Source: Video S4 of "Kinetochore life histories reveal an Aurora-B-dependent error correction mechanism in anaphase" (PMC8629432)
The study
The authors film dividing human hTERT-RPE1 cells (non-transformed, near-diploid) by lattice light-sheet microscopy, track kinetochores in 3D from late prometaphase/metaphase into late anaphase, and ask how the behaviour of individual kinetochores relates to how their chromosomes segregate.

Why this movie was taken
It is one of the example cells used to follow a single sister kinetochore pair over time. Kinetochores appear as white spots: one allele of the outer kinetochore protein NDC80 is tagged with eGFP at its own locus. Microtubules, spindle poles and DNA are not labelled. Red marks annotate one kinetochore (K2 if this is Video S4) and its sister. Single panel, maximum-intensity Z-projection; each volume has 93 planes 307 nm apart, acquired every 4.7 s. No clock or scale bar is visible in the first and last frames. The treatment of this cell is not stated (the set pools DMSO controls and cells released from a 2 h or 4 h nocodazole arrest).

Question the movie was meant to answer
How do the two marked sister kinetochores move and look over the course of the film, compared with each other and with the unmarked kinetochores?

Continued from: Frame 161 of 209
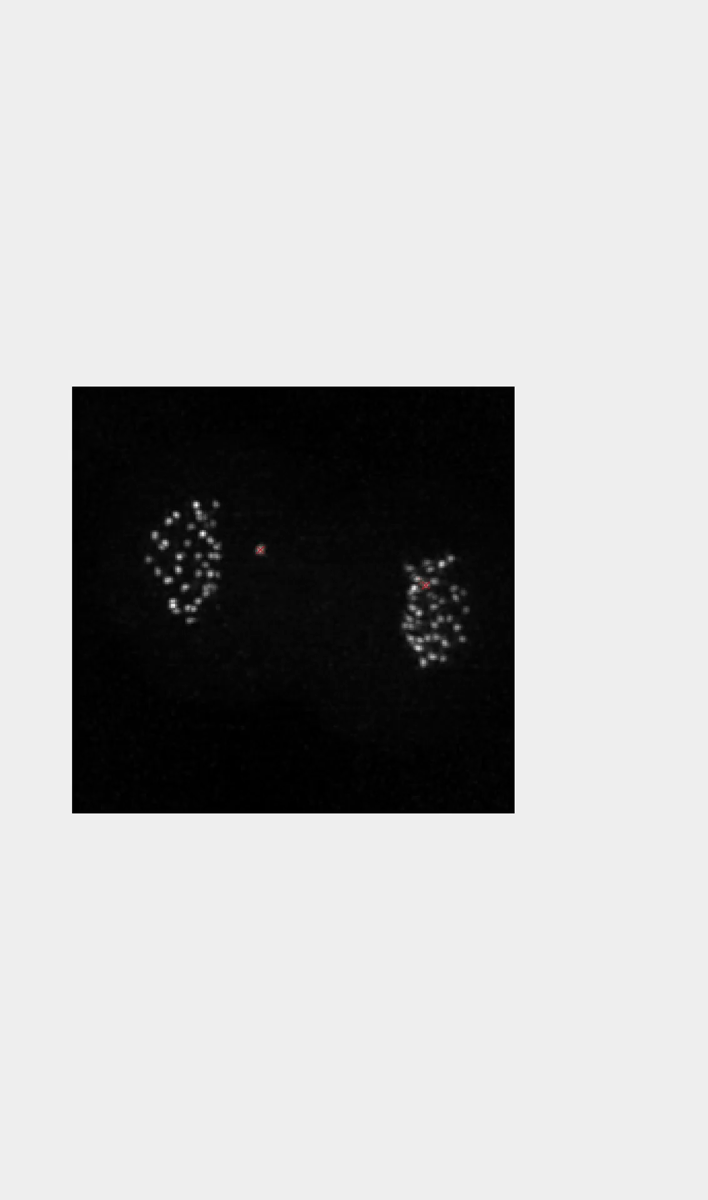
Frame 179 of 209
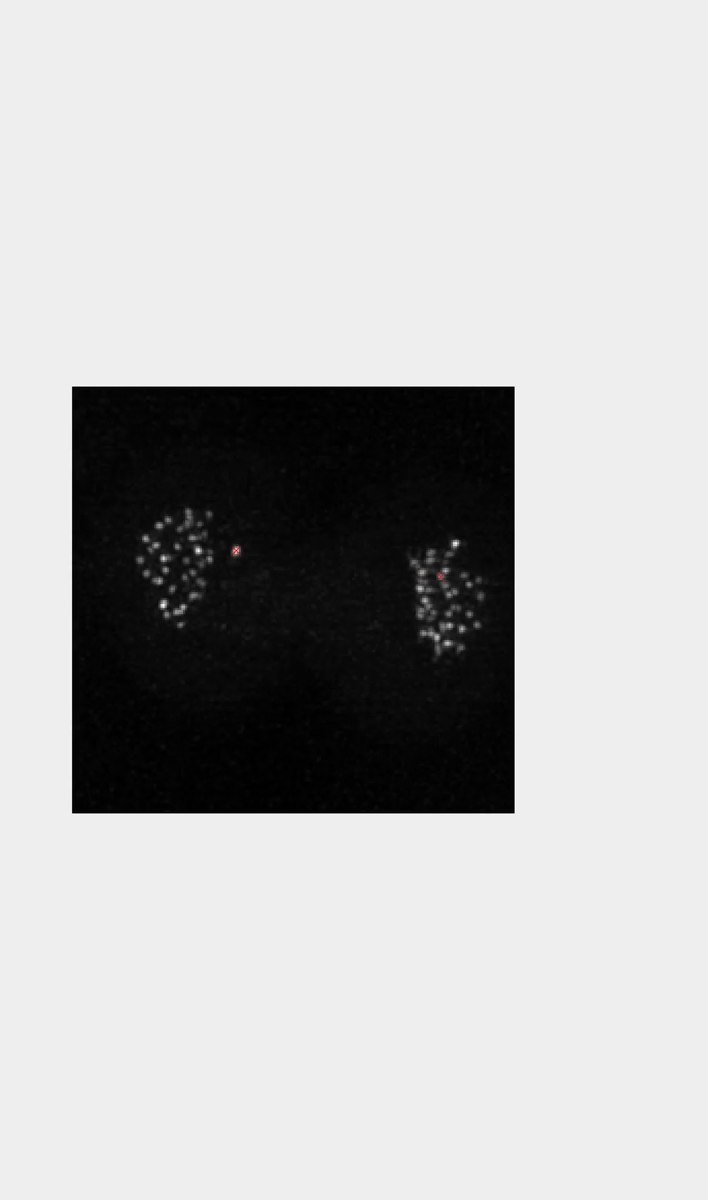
The lagging sister is steadily catching the set it should join, so its net pull now favours the correct pole. Over about 85 s it travels between two and two and a half times as far as that set and closes about a third of the remaining gap, with only a brief slackening midway. There is no sudden jump, which suits gradual shortening of the correct fibre against weakening opposition better than abrupt loss of a wrong attachment, though neither is visible directly. Its NDC80 spot looks elongated at times and compact at the end. That stretch lies obliquely to the direction of its partner and the mark hides part of the spot, so it is poor evidence for continuing merotelic tension.

The marked partner keeps at least its set's pace and stays among its kinetochores. The two sets separate by a further 8% or so in opposite directions, probably mostly by slow spindle elongation. This elongation alone cannot make the laggard outrun its set. It probably will rejoin, but it is still isolated about 14 min into the film.

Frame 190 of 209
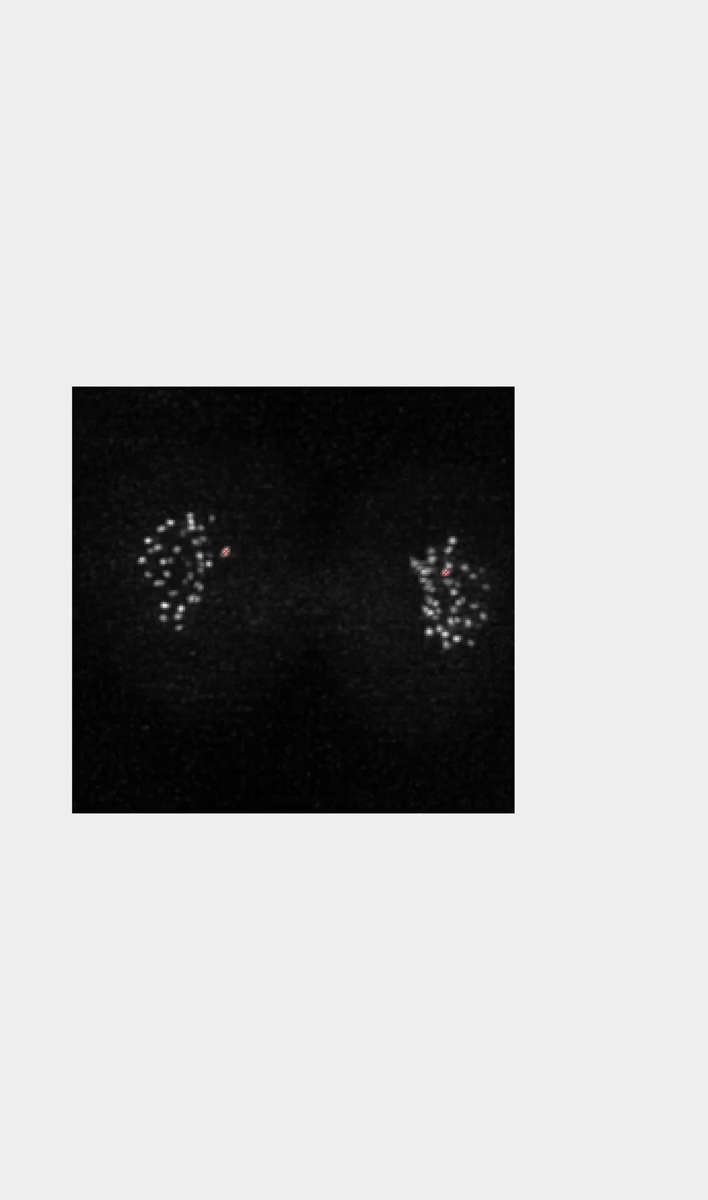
The lagging sister is still closing on the set it should join, now almost entirely by its own net movement toward the correct pole. Over about 52 s that set shows no net poleward progress and drifts back slightly near the end, while the laggard advances and the remaining gap shrinks by about a third. Because its set is nearly at rest, spindle elongation contributes little. Continued shortening of the correct fibre, with little remaining opposition, fits best. Most of its advance comes in the first 35 s. Its later near-pause coincides with the set's backward drift, so it need not mean renewed merotelic resistance.

The partner keeps its place as its own set moves outward slightly. The main sets separate by only a few percent, suggesting that elongation is nearly finished. NDC80 spots remain distinct, so outer kinetochores have not visibly disassembled. The laggard now sits just outside its set, close to rejoining but not yet incorporated.

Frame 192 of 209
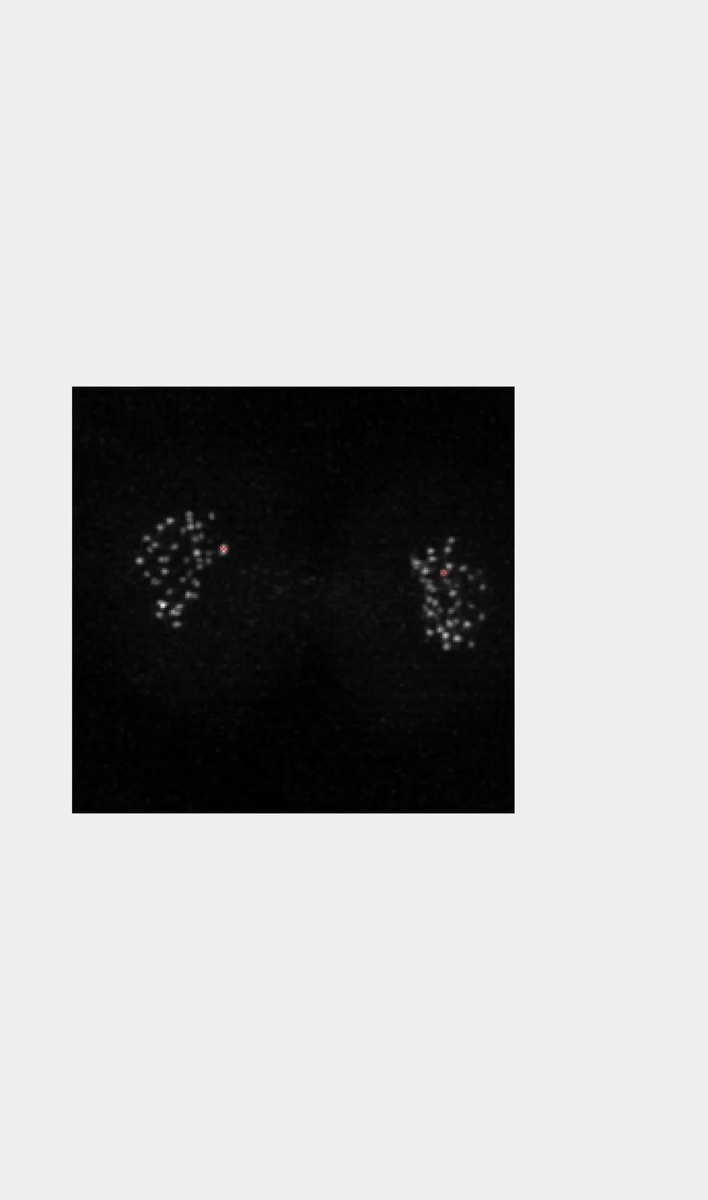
The cell shows little change over these 9 s (two intervals): the lagging sister and the set it should join shift together by a very small amount, and the gap between them stays essentially the same. The shared step probably reflects residual spindle elongation or drift of the whole set rather than a gain by the laggard. This pause is too short to show that wrong-pole microtubules are resisting again, and it does not overturn the earlier reading that the correct pole's pull is winning.

The laggard's NDC80 spot looks slightly elongated, but roughly across the spindle axis rather than toward its partner, and the mark covers much of it, so it is not evidence of merotelic stretch. The partner holds its place among its own set's kinetochores, which are nearly still. The laggard remains just outside its set, about 15 min into the film.

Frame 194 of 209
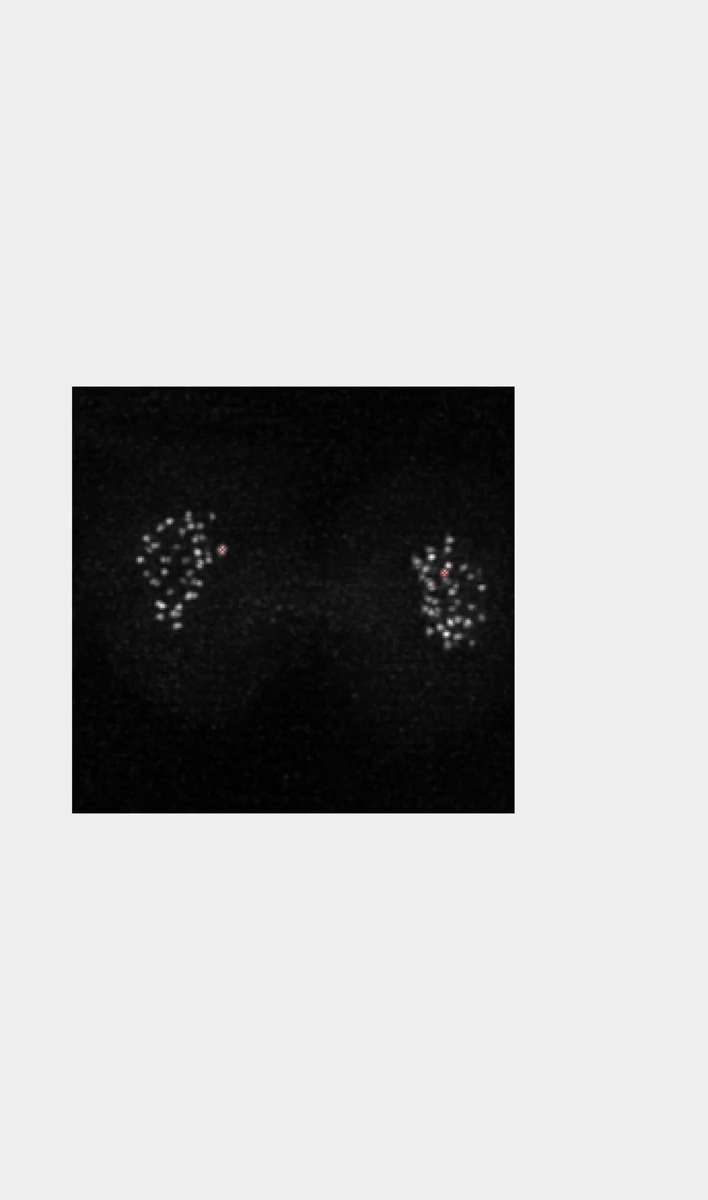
The cell is nearly static over these 9 s. The lagging sister edges poleward by a barely measurable amount while the kinetochores of the set it should join stay put or drift back very slightly. Any narrowing of the gap is about the size of frame-to-frame jitter, so it neither confirms renewed shortening of the correct fibre nor suggests that wrong-pole microtubules are pulling it back. The laggard has held most of its earlier gain, which fits little remaining opposition.

Its NDC80 spot, slightly elongated across the spindle axis at first, is compact and nearly round at the end. A change that quick, seen around the mark, may be noise or a shift in the kinetochore's tilt, and it gives no sign of merotelic stretch. The partner stays among its own set's kinetochores, and the spacing between sets is unchanged, consistent with elongation being almost over. The laggard is still just outside its set.

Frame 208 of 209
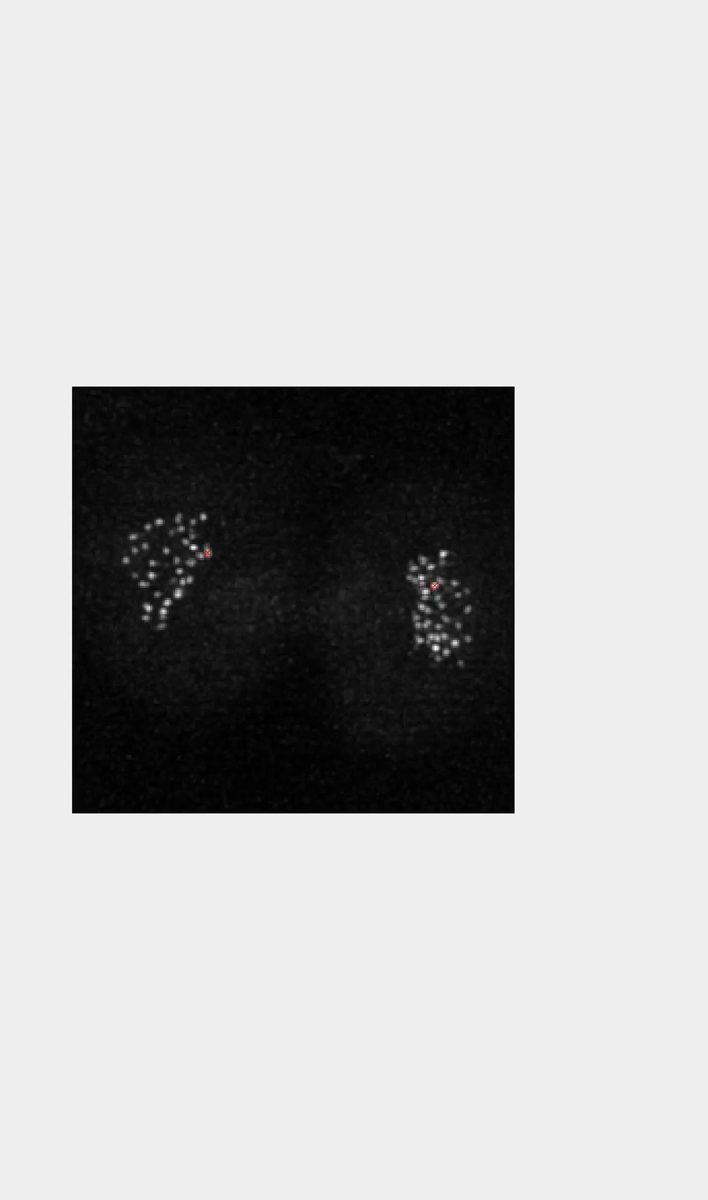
The lagging sister has now practically rejoined the set it should inherit. Over about 66 s it reaches that set's equator-facing edge, mostly in the first 35 s, then travels with it, touching or nearly touching its closest neighbours. It still outruns its set slightly, so final shortening of the correct fibre probably contributes, but so does a slight broadening or tilting of the set, and a projection could hide a gap in depth.

Both sets also shift the same way while sister spacing grows by only about 3%, so most of the motion is drift and rotation of the whole cell, with elongation nearly over. The partner stays within its own set. Diffuse haze, already faintly visible in late anaphase, strengthens relative to the kinetochore spots and forms two lobes with a darker waist between them. This may be a furrowing cell, though no membrane is labelled, and the stronger haze could reflect NDC80 leaving kinetochores or simply bleaching of the spots with the display rescaled. The marked pair therefore appears to segregate correctly, one sister to each side, after a long delay. Whether the late chromosome enters the main nucleus or forms a micronucleus cannot be seen without labelled DNA.

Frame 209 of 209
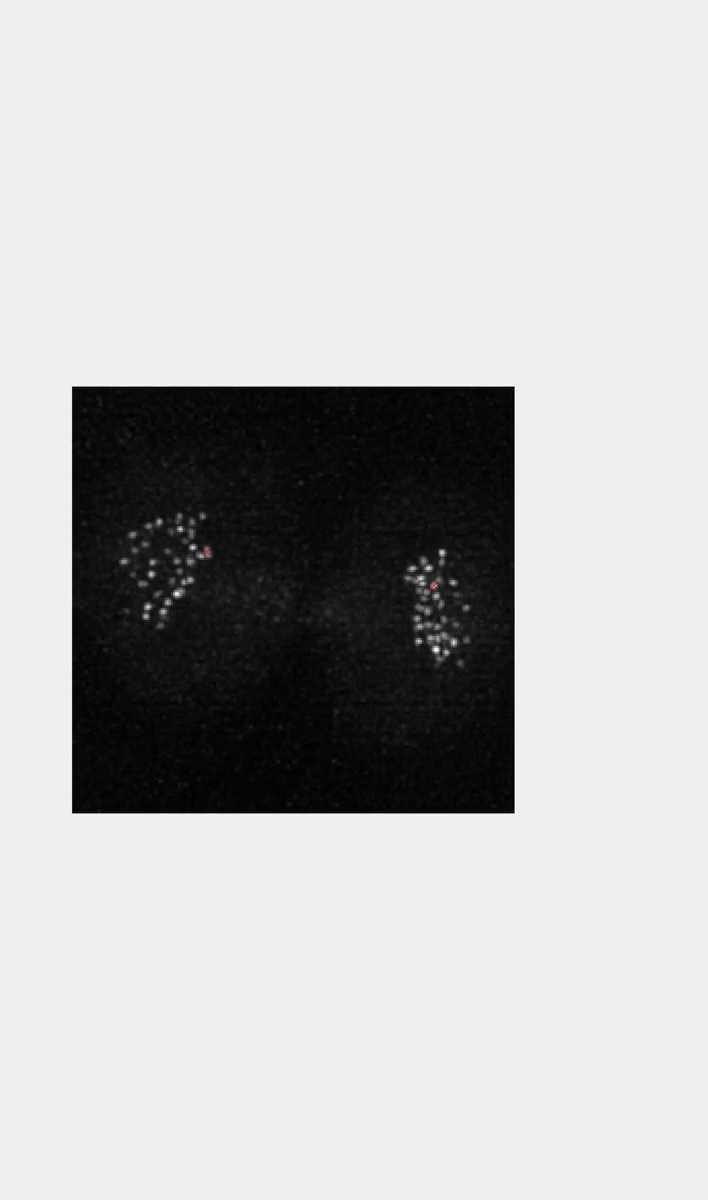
The cell does not visibly change over this single 4.7 s interval, which ends the film about 16 min after it began. The former laggard stays at its set's equator-facing edge, nearly touching its closest neighbour, and its partner remains among the other set's kinetochores. Holding position suggests the laggard's return is stable, although a gap in depth could still be hidden. Some NDC80 spots look fainter, but one frame cannot separate outer-kinetochore disassembly from noise or bleaching. The diffuse haze keeps its two lobes and darker waist, so furrowing remains only a possibility.

Across the film, the pair looked ordinary before anaphase, then both sisters stalled. The partner recovered early, while the other lagged for several minutes before moving steadily to the correct side. A merotelic attachment gradually overcome by the correct pole's pull remains the best explanation, but without labelled microtubules it is still an inference.

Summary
Before anaphase, this RPE1 cell holds joined sister chromatids between opposing kinetochore fibres, normally through cohesin. For about 6 min the NDC80-labelled kinetochores stay in one group while the spindle probably rocks back and forth by several degrees. The marked pair oscillates as a unit, reversing every 75 to 90 s per cycle for the first 4 min, near the 84 s period known for RPE1 cells (PMC12935310), then moves less. Anaphase begins at about 7 min, and by 7.8 min two sets are separated by a clear gap, as expected when cohesin is cut, fibres shorten and the spindle elongates.

Both marked sisters stall on the same side of that gap. The partner resumes poleward movement by about 9 min, but the other sister lags alone, with a faint NDC80 tail toward its partner. From about 10 min it moves with the set it should join. It then gains on that set as spindle elongation slows, and reaches its equator-facing edge by about 16 min. Opposing merotelic pulls, gradually overcome by the correct pole, explain this best, but microtubules were not labelled. Elsewhere, merotelic kinetochores are thought to reach the correct pole because more of their microtubules come from that side (PMC5966435).

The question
The movie answers the question clearly for motion in projection and partly for appearance. Before anaphase (frames 1–79) the sisters move together, closely spaced, and neither stands out from unmarked kinetochores. At frame 100 both trail the separating sets. Between frames 108 and 120 the partner leaves, and by frame 140 it has reached its set while its sister is isolated in the gap. The partner overlaps an unmarked neighbour at frames 133–136, so which of the two carries the mark afterward is uncertain, though both belong to the correct set. Frames 140–190 show the laggard's sustained approach, and frames 208–209 its near-contact with the correct set. Its spot is drawn out around frames 108–136, toward its partner, and is less clearly so later. The mark obscures its shape, and depth and attachment remain unknown.

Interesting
First, the partner also stalls, then leaves without the laggard speeding up. Residual chromatid linkage or a transient attachment error on the partner could explain this. I am confident of the motion, but not of the cause. Labelling DNA and ultrafine bridges, or cutting between the sisters with a laser, would test linkage.

Second, the laggard keeps moving while its set nearly stops, so its correct fibre may still shorten late in anaphase. I am fairly sure of the relative motion, though projection hides depth. Labelled microtubules with photoactivated marks on the fibre, tracked in 3D, could distinguish shortening from elongation. DNA and nuclear-envelope markers would show whether the delayed chromosome enters the main nucleus or forms a micronucleus.

Third, several unmarked kinetochores trail in early anaphase and largely catch up within about a minute. Brief, self-resolving errors may be common, or release may simply be asynchronous. My confidence is moderate. A commentary on this study links persistent lagging to reduced metaphase oscillation and short sister spacing, and reports more lagging kinetochores when Aurora B is inhibited (PMC8668953). Tracking all pairs in untreated cells, with and without mild Aurora B inhibition, could show whether the brief stragglers share that cause.

